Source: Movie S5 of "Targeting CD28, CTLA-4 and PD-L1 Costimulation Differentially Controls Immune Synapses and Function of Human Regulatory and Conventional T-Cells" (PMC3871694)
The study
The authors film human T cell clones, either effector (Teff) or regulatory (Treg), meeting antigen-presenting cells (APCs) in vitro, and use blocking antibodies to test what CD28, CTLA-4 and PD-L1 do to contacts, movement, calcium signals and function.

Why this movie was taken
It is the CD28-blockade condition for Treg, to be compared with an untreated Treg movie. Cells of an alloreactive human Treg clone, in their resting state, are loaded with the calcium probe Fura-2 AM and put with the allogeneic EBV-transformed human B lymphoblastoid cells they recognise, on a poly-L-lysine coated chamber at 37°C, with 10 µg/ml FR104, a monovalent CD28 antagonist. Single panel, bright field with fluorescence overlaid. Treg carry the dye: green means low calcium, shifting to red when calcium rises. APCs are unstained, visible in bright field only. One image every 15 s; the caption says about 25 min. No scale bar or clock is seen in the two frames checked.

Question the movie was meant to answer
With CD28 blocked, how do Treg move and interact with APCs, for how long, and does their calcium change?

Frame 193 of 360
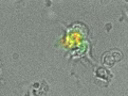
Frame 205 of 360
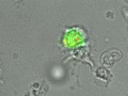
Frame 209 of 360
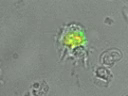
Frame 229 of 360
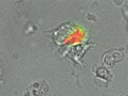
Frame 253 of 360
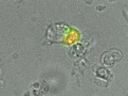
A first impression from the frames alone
The Treg and rounder APC exchange sides as the calcium plateau gives way to deep swings. Seen: the rounder APC lies beyond the Treg's upper edge in 163-184. It surrounds or overlaps the Treg in 204-214, then sits on the Treg's opposite flank by 234-253, while the granular APC stays below. The first deep calcium trough (205) falls during the overlap. The notes describe changing grip but not this passage of one cell under, over or around the other. Inference: losing one contact face and building another could interrupt receptor signalling, making the swings a result of contact turnover rather than an internal oscillator. Against a simple rule, calcium is also intermediate in 234 and 253, when the cells lie side by side, and high in 295-316, when they overlap. An overlying APC could also distort the ratio by scattering or absorbing the two excitation wavelengths unequally.

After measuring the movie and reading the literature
Partner cell crosses over T cell; calcium swings
In one filmed conjugate, an antigen-presenting cell slid from one side of a regulatory T cell to the other in about three minutes while the T cell's calcium display began to swing, but how far the cells overlapped did not predict calcium, and whether the sliding caused the swings is untested.

The causal claim could not be tested: there is one conjugate, no raw calcium ratio, no depth information and no blinded tracking. What follows concerns that one cell.

A regulatory T cell with CD28 blocked stays attached to two B-lymphoblastoid cells for most of the movie. The first reader saw the rounder one pass from one side of the Treg to the other as high calcium gave way to deep swings.

The passage is real. The file holds 90 distinct images, each repeated four times. In hand-placed outlines the rounder APC sits at about 40 degrees from the Treg in 173-185, covers 0.93 of it at 205, and lies at about 170 degrees by 233. The Treg barely moves. The crossing takes roughly three minutes; which cell is on top is unknown.

The timing is less tidy. Hue is pinned near the end of the colour scale in 42-170, so a plateau cannot be told from hidden swings. Dips begin at 173; the first substantial one (193) comes at overlap 0.50, and the deepest of the passage (205) at greatest overlap.

Overlap does not explain calcium overall. Across 47 images the correlation is 0.24 (p 0.20), and 0.10 after detrending. The cell is magenta at 0.88 overlap (289) and yellow-green at 0.14 (233). With the bearing nearly constant, 7 of 10 steps are large, against 8 of 15 during the passage. An optical artefact is unlikely: overlapped and free parts of the Treg share one hue (median difference -0.008).

One result goes against a pure coincidence. The APC's bearing changes more when calcium is low (0.63). But outlines were placed unblinded at about one-pixel precision; one pixel of error cuts the link to 0.34; it is not significant when the cells are well separated; bearing change is unrelated to the size of hue change (0.03); no order is resolved; many variables were tried. Low calcium releasing the grip, or annotation bias, would look the same.

In S1 one parked effector T cell shows similar swings (27 of 76 large steps against 20 of 46), its round APC on one side where inspected. Cell type and drug differ, and that APC changed shape. In S3 a T cell shifts round its APC without calcium response. None of five movies repeats the event.

The paper plots a swinging anti-CD28 Treg trace (Fig 4C) and counts peaks; I did not find the passage described. Calcium oscillations in T-B conjugates and links between T cell shape and calcium are published. I judge this one genuine event accompanying ordinary oscillations, cause undecided.

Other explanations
1. Contact turnover drives the troughs (first reader), about 17%. For: the 205 trough; bearing change against hue 0.63, 0.62 after correction for distance and time, above a smooth-path-plus-noise simulation (97.5th percentile 0.39). Against: no overlap link; no link with size of hue change (0.03); lag 0 is strongest (0.63; neighbours 0.24 and 0.34), so no order; outlines were integer-precision, placed by one analyst who had seen the colours; many variables were tried without correction; 1 px error roughly halves the link; p 0.21 when the cells are well separated. The annotation-free brightfield measure gave 0.00 (upper) and 0.18 (lower), but failed its own check against APC movement (0.06), so it neither supports nor refutes.

2. Reverse order: low calcium loosens the grip and lets the APC shift, about 17%. For: calcium as a T cell stop signal (established knowledge; PMC5747518 abstract); the same lag-0 association. Against: no order resolved at 15 s.

3. Optical distortion by the overlying APC, under 5%. Against: hue inside minus outside the overlap, median -0.008, quartiles -0.024 to 0.004, n 42 images; magenta at 0.88 overlap (289); the S3 cell stays near hue 0.41 while overlapping. For/limit: S3 was already green, so it cannot show a red-to-green shift.

4. Display clipping makes the onset look sudden. Clipping is shown for 42-170; it could affect onset timing, not the later swings.

5. Bias: brightness or mask changes with colour shift the outlines or centroid, producing the 0.63. Not excluded; about 10%.

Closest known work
Nearest: PMC7084896 (opened): mouse D10 helper T cells with CH12 B cells, Fura-2; 13 of 17 conjugated versus 6 of 20 lone cells oscillate, 0.036 Hz, attributed to channel feedback. Same: calcium swings during B cell contact. Differs: faster than 15 s imaging can follow, mouse helper cells, no contact geometry.
PMC4549951 (opened): mouse CD4 T cells on dendritic cells; elongated-mobile cells have low calcium, round-flattened cells strong calcium. Same: contact behaviour linked to calcium level. Differs: compared between cells, not followed within one conjugate; no CD28-blocked Treg.
PMC3509022 (opened): meeting abstract of the same study; contact times and peak rates only.
Seen as search results only: PMC5747518 (calcium signals coincide with pauses in migrating human T cells), PMC10641176 (Jurkat oscillators), PMC5775504 (durable interactions without stable synapse).
Left as new: one event, an APC changing sides on a CD28-blocked Treg during calcium swings, and an unblinded same-time association of bearing change with low calcium.

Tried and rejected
Overlap, change of overlap and centre distance against hue: no link. APC step against hue: 0.29, p 0.05 in 173-357, weak. Lagged overlap: no clear peak. Inside versus outside overlap hue: no optical offset. Autocorrelation: no clear fixed period in S5 or S1. Annotation-free brightfield change: failed its sanity check, discarded. Bearing change against hue: positive, but post hoc and unblinded. Only display hue could be measured.

